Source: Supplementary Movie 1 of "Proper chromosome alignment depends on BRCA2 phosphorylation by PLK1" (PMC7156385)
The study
The authors ask whether phosphorylation of the tumour suppressor BRCA2 by the kinase PLK1 matters in mitosis. They use human DLD1 colorectal adenocarcinoma cells lacking functional BRCA2, stably complemented with full-length EGFP-MBP-tagged BRCA2, either wild type (WT) or the breast cancer variants S206C or T207A.

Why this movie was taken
It is one of three representative time-lapse videos, one per cell line. By the listed order (WT, S206C, T207A) this should be the WT line, but no label in the frames confirms it. Cells were synchronised by double thymidine block, released for 4 h, then filmed with a 40x oil objective every 5 min. This is transmitted light (the methods say phase contrast), one greyscale panel, with no fluorescent marker shown. The printed clock appears to be hours:minutes, from -00:05 to 00:40; the paper counts time from nuclear envelope breakdown. Scale bar 10 µm.

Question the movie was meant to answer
How does a cell of this line change in shape and appearance through mitosis, and how long does it take?

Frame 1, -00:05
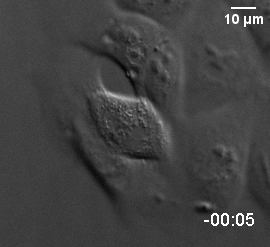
The central cell is a colorectal carcinoma cell entering mitosis, about to sort its duplicated chromosomes on a spindle. It has begun to round up: its steep edges cast strong relief shading and its cytoplasm is thick and granular, while the neighbours lie flat and several still show nucleolus-like bodies, as interphase cells do. Rounding is incomplete, because the cell keeps angular corners, probably where it still adheres to neighbours or substrate. By the movie's clock this is late prophase, five minutes before envelope breakdown, but I cannot see an intact nucleus: no border or nucleolus can be traced. A smooth, organelle-poor patch lies off-centre, only about 11 by 5 µm, small for a whole nucleus, with short streaks beside it that could be condensed chromosomes. The patch may be part of the nucleus in focus or an early spindle region, so the state of the envelope stays open.

In human cells generally, CDK1–cyclin B drives this entry, cortical actomyosin and osmotic pressure round the cell, and envelope breakdown lets microtubules reach the kinetochores. The spindle checkpoint then delays anaphase until the chromosomes are attached. PLK1 helps stabilise those attachments, and the study asks whether its phosphorylation of BRCA2, better known for DNA repair, matters here. If this is the WT line, as the listed order suggests, it sets the reference for the variants. The measure is the time from breakdown, clock zero, to chromosome separation and division; BRCA2 and PLK1 themselves are not visible.

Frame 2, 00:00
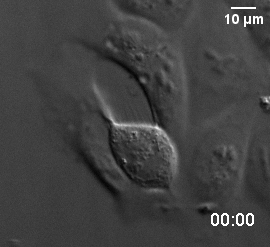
The cell is now at envelope breakdown by the movie's clock, and it is pulling itself in as it rounds. Its edge beside the cell-free gap has retreated by roughly 10 µm in five minutes and its opposite edge has advanced by a similar amount, while the nearby flat cells largely kept their places, so the body itself moved. It is also more compact, its long axis falling from about 36 to 32 µm, with smoother, more convex sides. Cortical actomyosin tension, together with loosening of substrate adhesions, probably drives this. Two corners stay drawn out where the cell meets its neighbours across the gap, suggesting that these contacts hold while adhesion elsewhere gives way. Faint striations on the vacated substrate could be retraction fibres.

Inside, a loose, elongated cluster of coarse bodies runs across the cell for about 10 µm, bordering the smooth patch. The patch has kept its size and its place within the cell through clock zero. A nucleus that had just opened would be expected to lose such a clear zone, so the patch may instead be spindle territory, with the cluster being chromosomes in prometaphase; a nucleus not yet mixed with cytoplasm is the alternative. No nuclear border can be traced and no tight plate has formed, so the frame does not fix the moment of breakdown.

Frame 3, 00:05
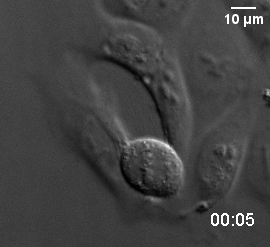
The cell is now in prometaphase and has nearly finished rounding, while its chromosomes appear to be gathering toward the spindle equator. The loose cluster of coarse bodies seen at clock zero has given way to an irregular but upright band across the cell, slightly off-centre, with smoother zones now on both sides rather than one. The band is probably a forming metaphase plate, and the smoother zones probably mark the spindle, whose microtubules exclude larger organelles; granules sit mainly near the cortex. So much alignment by now means the envelope had opened by about clock zero, and perhaps somewhat earlier. The band is still ragged, so alignment may be incomplete, and without a DNA marker aligned organelles remain possible.

The flat edge facing the gap has bowed outward and one drawn-out corner has smoothed away, as expected when cortical tension and internal pressure even out the surface. The body has shifted about 5-6 µm further from the gap, but a tapered connection still joins it to one neighbour, so that contact has outlasted rounding. Neither chromosome separation nor furrowing is visible.

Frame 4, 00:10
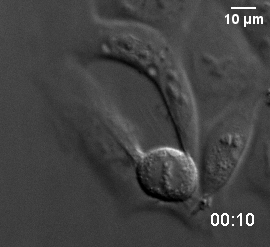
The cell has brought most of its chromosomes into alignment and now looks like early metaphase. The ragged band of five minutes ago has tightened into a straighter, narrower bar, about 10-12 µm long and now near the cell's centre. Broad smooth zones flank it, as expected of spindle halves that exclude organelles, and the granules lie toward the periphery. This makes a chromosome plate much more likely than a line of organelles. Motors and microtubule dynamics probably drove the congression. Its edges remain knobbly, so a few chromosomes may still be off the plate, and attachment itself, the step PLK1 helps stabilise, cannot be seen. With no separation or furrow visible, the checkpoint may still be holding anaphase back.

The body has moved another 6-7 µm, mostly sideways toward the flat cell with prominent nucleoli that does not border the gap. That cell has become narrower and steeper where the rounded cell closes on it, perhaps because it is being crowded. The ends of both cells bordering the gap have followed the mitotic cell, which suggests they remain mechanically coupled to it; the tapered connection persists.

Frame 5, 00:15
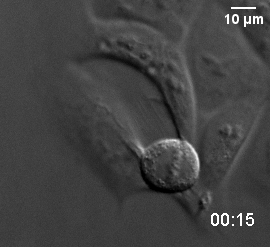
The cell is holding in metaphase: its chromosomes still form one bar across the spindle, with no split into two sets and no furrow. The checkpoint may still be restraining anaphase while the last kinetochores attach, or it may already be satisfied with APC/C now degrading securin and cyclin B; transmitted light cannot tell these apart.

The plate is not static. It has tilted by roughly 12-15° and now lies about 2 µm off-centre, toward the flat cell with prominent nucleoli, so the smooth spindle zone on the other side is the larger. Dynein at the cortex pulling on astral microtubules commonly rocks spindles this way, though rotation of the whole cell could add to the tilt. The bar also looks broader and less crisp, which probably reflects tilt or focus rather than separation.

The body's retreat has reversed, by about 3-4 µm back toward the gap. The adjoining tips moved with it, supporting mechanical coupling; tension from the attached neighbours may be pulling it back.

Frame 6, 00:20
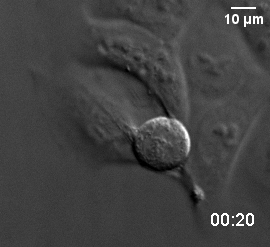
The cell is still in mitosis, with no furrow or elongation, but its metaphase bar is no longer clear. In its place, a short curved ridge and a patch of coarse texture lie near the centre, and the two smooth spindle zones are no longer distinct. The spindle has probably rotated or tipped so that the plate is seen obliquely; a focus change as the cell moved could add to this. Very early anaphase is possible, but I cannot resolve two separated chromosome sets, so this frame cannot time its onset.

The outline is now almost circular, as high cortical tension would produce. The body has moved about 8-9 µm toward the gap, continuing the reversal faster. The bordering neighbours' ends moved with it and the gap shortened, so neighbour traction is probably pulling a weakly attached cell. On the trailing side, a strand to a small granular body has lengthened, suggesting a residual attachment under tension.

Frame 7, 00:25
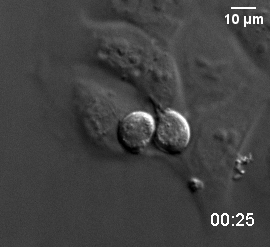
The cell has passed through anaphase and cleaved in two since the last frame, so the checkpoint has been satisfied. A single sphere about 22 µm across is now two rounded daughters of similar size, each roughly 14-18 µm, separated by a deep cleft. APC/C must have freed separase to part the chromatids; a RhoA-driven actomyosin ring, positioned by the anaphase spindle, then probably constricted the equator. The chromosome movements fell between frames. Because human cells generally need several minutes from anaphase onset to deep furrowing, the lost metaphase bar at 00:20 now more likely reflects anaphase about to begin or just begun, about 20 minutes after breakdown.

The daughters probably remain joined by a midbody bridge, but I cannot resolve one, nor reforming nuclei. Each daughter abuts a different gap-bordering neighbour, one through a short thick strand, so division has partitioned these contacts. The pair's midpoint has shifted about 5 µm further toward the gap, consistent with continued neighbour traction.

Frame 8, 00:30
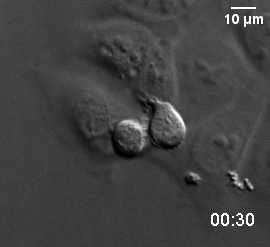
The daughters are moving apart and starting to leave the rounded state, though not in step. One has changed from nearly round to a teardrop about 19 µm long, its narrow end toward the granular neighbour. The single strand there has become a broader, irregular fringe of small projections. This suggests active protrusion as CDK1 activity falls, cortical tension relaxes and Rac-driven actin assembly resumes, although pulling through the old contact could also draw out the teardrop. Its sister remains round and looks slightly smaller, about 12-15 µm; a focus or height difference could explain this, so it need not mean unequal division.

The narrow cleft has opened to roughly 2-3 µm. Fine, rough material lies between the cells, probably small blebs or membrane tethers; a midbody bridge could be hidden there, so I cannot say whether abscission has occurred. Neither daughter shows a clear nuclear outline, leaving envelope reassembly unresolved.

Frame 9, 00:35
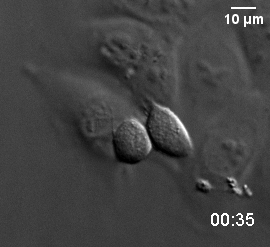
The daughters are re-spreading, and the second has now joined in. The teardrop cell has become lemon-shaped, lengthening from about 20 to 25-26 µm at similar width, with a new tapered end opposite the old contact. Its outlined area has grown by roughly a fifth, so it is flattening and adhering rather than only being stretched. The new point could come from active actin protrusion as cortical tension relaxes, or from tension along a remnant attachment, because it faces roughly toward the small granular body to which a strand ran at 00:20; the frames do not decide between them. The fringe toward the granular neighbour has thinned into fine strands, possibly filopodia or retraction fibres.

Its rounder sister has widened to about 15 by 18 µm and gained a blunt corner toward its partner. Flattening is the likely cause, which weakens the case for unequal division, though focus may contribute.

The 2-3 µm cleft has closed, so the separation at 00:30 was temporary. The rough material there is no longer visible, as if blebs had retracted or been covered. A midbody could persist at this contact; neither abscission nor nuclear reassembly can be judged.

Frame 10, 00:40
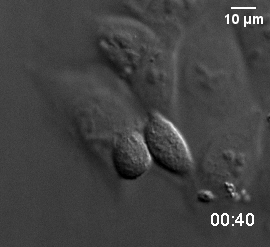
The daughters continue to re-spread, still pressed together. The lemon-shaped daughter has lengthened to nearly 30 µm at about the same width, both ends remaining tapered, which fits continued adhesion and traction at its poles. Both daughters now have larger outlines than five minutes ago, as expected of rounded cells flattening onto the substrate. The lemon cell's fine strands have disappeared into the granular neighbour's tip, perhaps absorbed into a firmer contact. The sister keeps a round free end, but its opposite end is losing its sharp border where it meets the elongated neighbour, probably as it flattens there or overlaps that cell.

The pair has moved about 5-6 µm away from the granular neighbour's body. The adjacent flat cell's nucleus moved about 4 µm the same way while the granular neighbour's body and more distant cells stayed, so this is local movement, not stage drift. Coupling between the daughters and that flat cell would explain it, but independent crawling of both is possible.

Neither nuclei nor a midbody can be resolved, so I cannot say that G1 has begun. This cell divided within 25 minutes of the movie's breakdown point, with anaphase probably near 20 minutes; one cell cannot establish normal timing for the line, or show BRCA2's role.

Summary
A dividing cell rounds up to give its spindle space, aligns its chromosomes, waits for the spindle checkpoint, then separates its chromatids, cleaves and re-spreads. Here a colorectal carcinoma cell was angular and only partly rounded at -00:05, with no nuclear border to be seen. It pulled in around breakdown (clock 00:00), probably by cortical actomyosin tension and loosened adhesion, with coarse bodies already loosely clustered beside a smooth patch, and was nearly round by 00:05, with a ragged chromosome band. That band tightened into a probable metaphase plate at 00:10 and held, tilted, at 00:15. By 00:20 the plate was unclear in a near-circular cell, probably through spindle tipping or the approach of anaphase. At 00:25 two daughters were separated by a deep cleft, so anaphase and most of furrowing had occurred, presumably through APC/C, separase and a RhoA-driven ring. From 00:30 to 00:40 the daughters re-spread unequally while staying close, one becoming lemon-shaped. The cell shifted repeatedly, together with the neighbours it still touched. BRCA2 and PLK1 activity were not visible.

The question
The movie answers partly. The shape sequence is clear: angular (-00:05), nearly round with a gathering band (00:05), plate (00:10-00:15), circular (00:20), two cells (00:25), re-spreading (00:30-00:40). Timing is coarser. Cleavage was well advanced by 25 minutes after the movie's breakdown point; anaphase began after 00:15 and before 00:25, probably near 00:20. The start point is the weaker end: the companion movies show an outlined nucleus at their clock zero, but this cell shows none even at -00:05 and has a band by 00:05, so breakdown may have come somewhat earlier than the clock says. The companion cells first appear cleaved at about 00:50 and 01:00, so this cell was the fastest of the three, but three single cells, none labelled in the frames, cannot give any line's normal duration or test BRCA2 phosphorylation. Chromatid separation was never seen directly. Abscission and nuclear reassembly are unresolved, so the end of mitosis is not fixed.

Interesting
First, the daughters separated within about 25° of the line joining the two retained neighbour contacts (00:20-00:30), and each kept one. In MDCK epithelial cells, E-cadherin contacts recruit LGN and NuMA and orient spindles toward them [PMC5216124]; here the link is a guess from one cell. Laser-cutting one contact, or depleting LGN, and measuring spindle angle would test it.

Second, the mitotic cell moved away from the gap, then back, with neighbouring tips following. Mechanical coupling is likely; whether neighbours pull or are pulled is uncertain. Traction force microscopy, E-cadherin tension sensors or local contact ablation could separate these.

Third, one daughter elongated by 00:30-00:35 while its sister stayed rounder. The observation is firm, its cause uncertain: better adhesion, inherited contacts or a remnant attachment pulling on its far end, or unequal volume could each explain it; the two had similar outlines at 00:25, which makes unequal volume less likely. Imaging actin and paxillin with 3D volume measurements, and comparing isolated cells on uniform matrix, would distinguish them.

